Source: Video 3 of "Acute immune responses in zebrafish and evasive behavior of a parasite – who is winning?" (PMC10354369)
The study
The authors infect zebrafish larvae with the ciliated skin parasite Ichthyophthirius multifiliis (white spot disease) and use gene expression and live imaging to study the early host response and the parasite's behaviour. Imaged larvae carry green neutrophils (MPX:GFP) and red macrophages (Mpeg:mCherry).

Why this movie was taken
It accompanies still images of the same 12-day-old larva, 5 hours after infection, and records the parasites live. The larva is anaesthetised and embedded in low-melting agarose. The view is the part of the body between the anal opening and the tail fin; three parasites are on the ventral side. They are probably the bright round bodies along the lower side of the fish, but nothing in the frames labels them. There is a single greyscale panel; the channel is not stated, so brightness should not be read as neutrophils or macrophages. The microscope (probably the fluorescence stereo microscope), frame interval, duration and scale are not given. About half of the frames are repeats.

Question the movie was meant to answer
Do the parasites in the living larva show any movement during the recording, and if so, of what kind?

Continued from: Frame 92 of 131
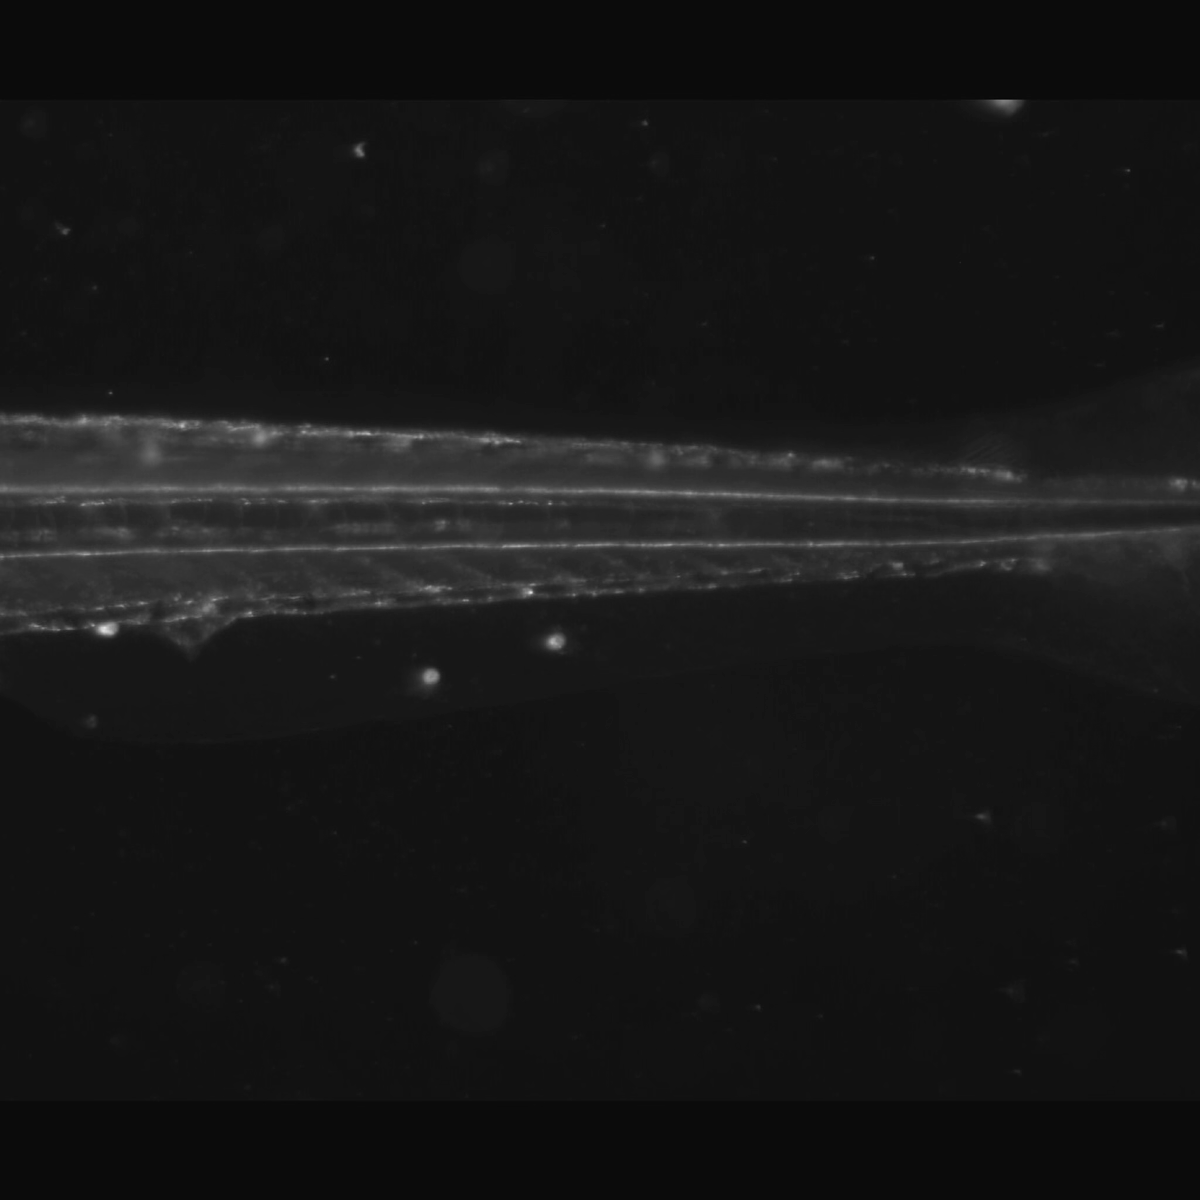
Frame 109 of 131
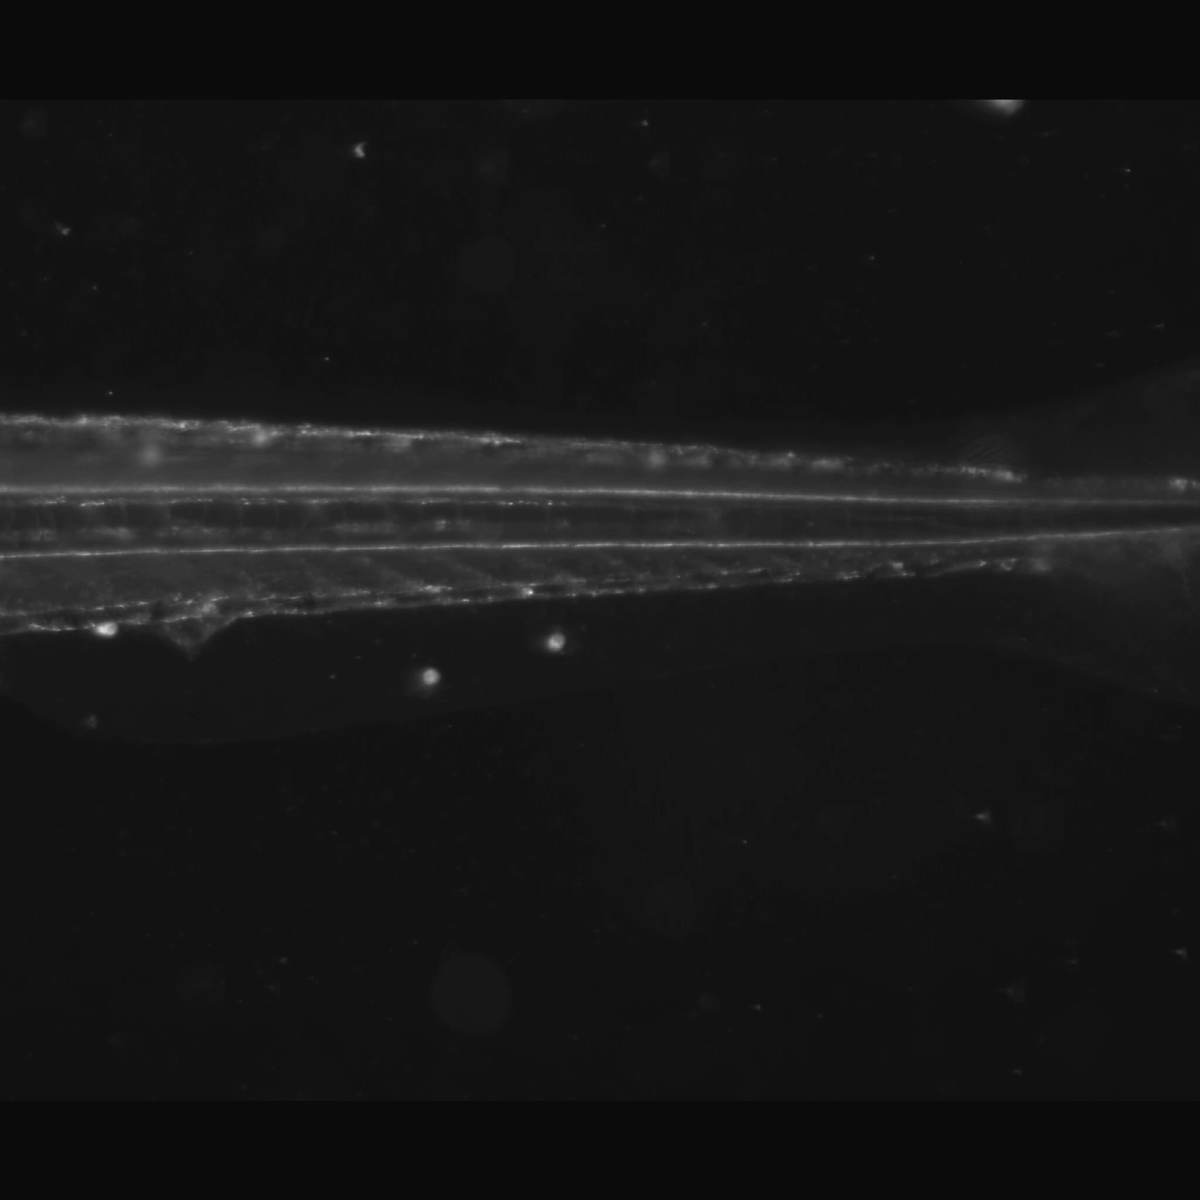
The parasite against the ventral margin has gone through one more complete cycle. Its brightness swung from the ventral side to the dorsal side and back, so it ends looking much as it began. The ventral-bright face has now recurred at nearly equal spacing, about every eight or nine new images. Such a regular exchange of flanks is good evidence that the cell is rolling about its long axis, though rocking to and fro at the same rhythm would look similar. Its headward shift has come to an end, leaving it about a fifth of its length from where it started.

The two fin-fold parasites hold their sites. The posterior one's bright arc has drifted back a little toward the ventral side rather than making another turn, and the anterior one still changes its interior too quickly to follow.

The body in the dorsal flank moved slightly dorsally and taller, then drew itself in again, ending as a round, slightly more distinct blur over the same stretch of muscle. The patch behind it and the muscle boundaries stay fixed, so the change belongs to this body. This return to a round shape fits a leukocyte retracting a protrusion, or a flexible ciliate shortening or turning end-on; neither is favoured.

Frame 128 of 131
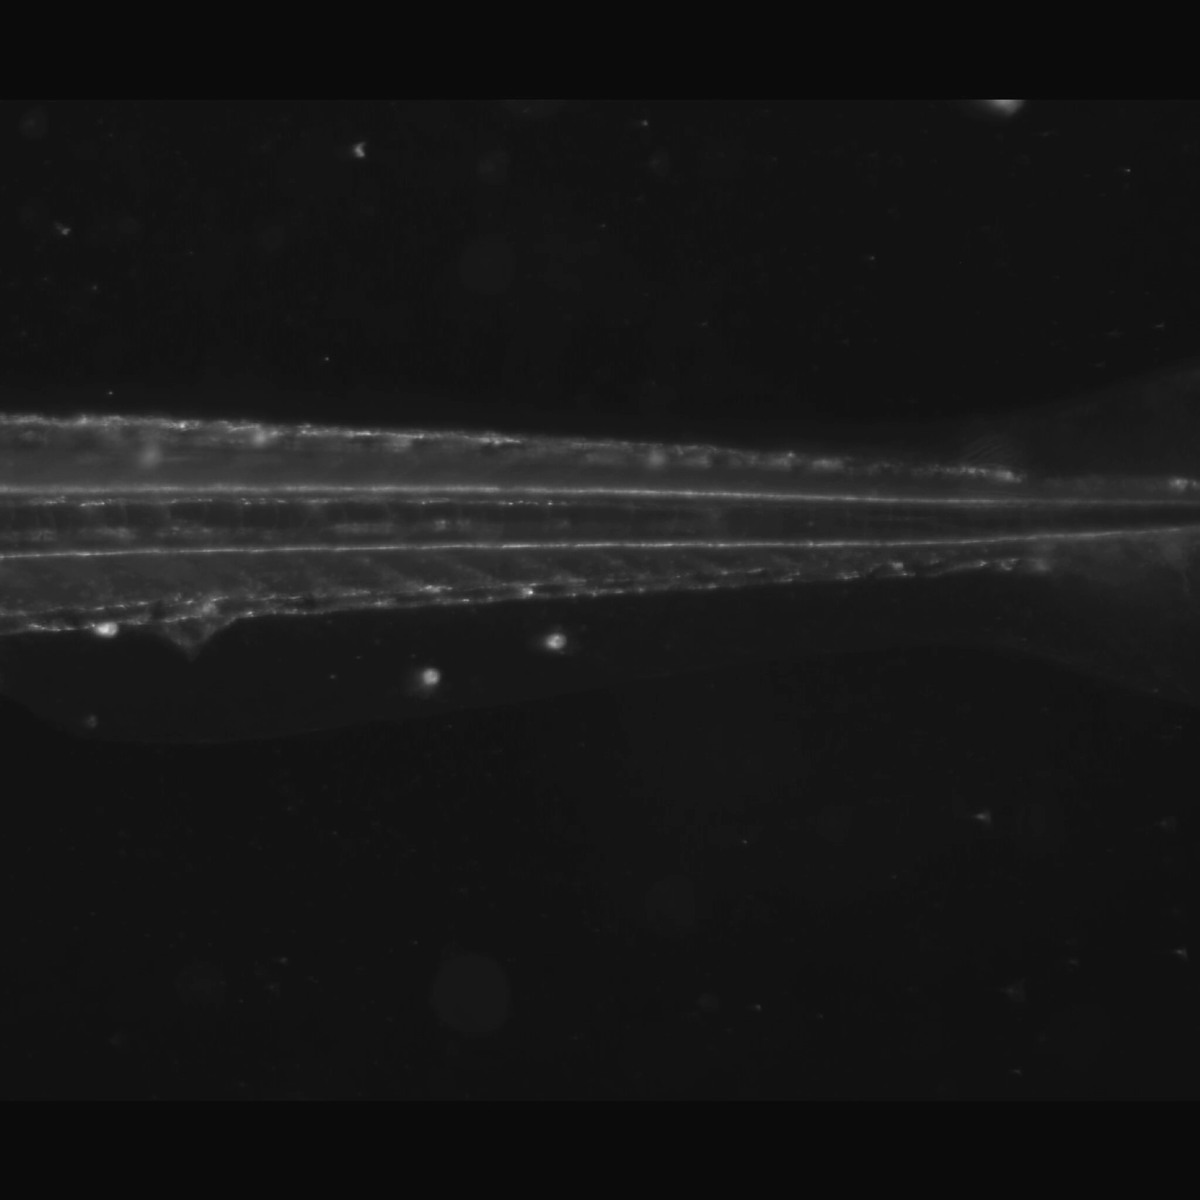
The parasite against the ventral margin is still cycling at its earlier pace. Its dorsal side brightened, with the dark tail-side region briefly visible again, and then its ventral side brightened, so its rolling has neither stopped nor clearly slowed. It stays at its new place, slightly headward of where it began.

The fin-fold parasites hold their sites. The posterior one keeps its bright arc on the ventral-headward side, later broken into separate bright points, without another full turn. The anterior one goes on changing its interior in nearly every image.

The body in the dorsal flank lingers over the same muscle, then drops ventrally by about a quarter of its width late in the interval and becomes slightly taller, while the patch behind it is unchanged. This local wandering does not identify it.

So far, then, none of the three ventral parasites has migrated far. All are active in place, and the one in the posterior fin fold has been seen to rotate.

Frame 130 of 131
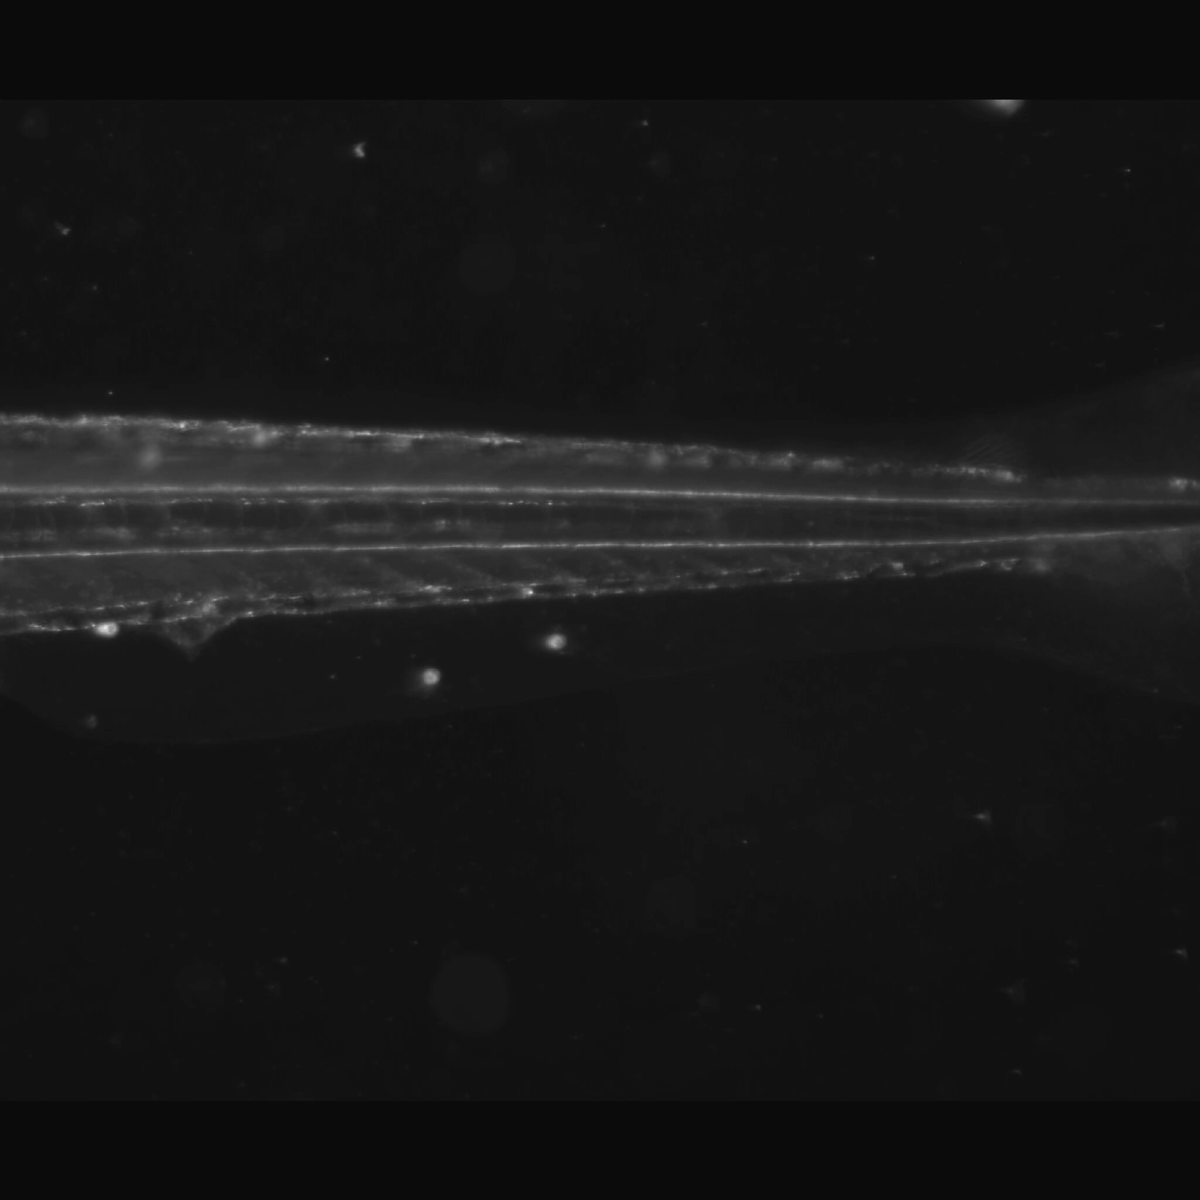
The parasite against the ventral margin is still active at the very end. Within this short interval its brightness moves from the ventral side back toward the dorsal side, the next step in its regular cycle, while the adjoining host margin and outgrowth stay fixed. Rolling on its cilia remains the likeliest reading.

Both fin-fold parasites also look different inside without leaving their sites, the posterior one with a smoother arc on its headward side and the anterior one with another new pattern of patches. The body in the dorsal flank stays over the same muscle, with no new run or clear change of shape.

The answer is therefore yes: the ventral parasites move in place. The posterior fin-fold parasite has been seen to rotate, the one at the body margin probably rolls in a regular rhythm and has shifted slightly headward, and the anterior one stirs too quickly for its turning to be followed. None migrates through the skin.

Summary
Ichthyophthirius theronts enter fish epidermis and become trophonts, ciliated feeding cells described as rotating continuously in their epidermal enclosure [PMC7507210]. Here, 5 hours after infection, three rounded bodies, probably the parasites, stay in the ventral skin of the larval tail throughout, and all three are active in place. The posterior fin-fold parasite rotates: a bright arc sweeps about half a turn round it (frames 16–34), pauses, then makes about one full turn in the same sense (55–66) and pauses again with small swings. The parasite at the ventral body margin alternates between a dorsal-bright and a ventral-bright face in a regular rhythm, about every eight to ten new images, and shifts headward by about a fifth of its length, mostly between frames 66 and 97, while the host tissue stays still. The anterior fin-fold parasite keeps its centre but changes its interior pattern in almost every new image. A blurred body in the dorsal flank, of unknown identity, runs headward (1–16), turns ventrally and tailward (16–24), then wanders locally while changing shape. Frame interval is unknown, so no rates can be given.

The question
Yes. The movement is local and rotational. Rotation is seen directly in the posterior fin-fold parasite, whose arc passes dorsal, tailward, ventral and headward in turn; it runs in bouts, and the cell's centre wobbles by up to about a fifth of its width. In the margin parasite the regular exchange of bright flanks makes rolling about its long axis the likeliest reading, though rocking is not excluded and its direction is uncertain. The anterior parasite is certainly changing inside, several times more than fixed host spots do, but too fast between images to show whether it turns. Cilia are not resolved, so they are the likely motor rather than a demonstrated one. None tunnels away through the skin; the only lasting change of place is a small fraction of a cell length.

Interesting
1. The dorsal-flank body travels, turns and then wanders (frames 1–24, 32–130). It could be a leukocyte patrolling infected skin or a fourth parasite. Its blurred width is close to that of the ventral parasites, which leans weakly towards a parasite, but blur enlarges it. Its independent movement is fairly certain, its identity is not. Two-channel confocal stacks of MPX:GFP and Mpeg:mCherry with labelled parasites would tell.

2. The posterior fin-fold parasite turns in bouts (16–34, 55–66) and otherwise nearly stops, whereas the margin parasite cycles steadily. The bouts are well supported; their cause is not. Pocket tightness, feeding or contact with host cells could gate ciliary beating. Fast high-magnification imaging of cilia together with leukocytes would test whether pauses follow contact.

3. The margin parasite moves headward while it rolls (66–97), then holds its new place. It may be enlarging its pocket or pushing slowly along the body margin. The shift is well supported, its meaning is not. Longer recordings with labelled epidermal cells would show whether the pocket grows, moves or only lets the parasite slide within it.

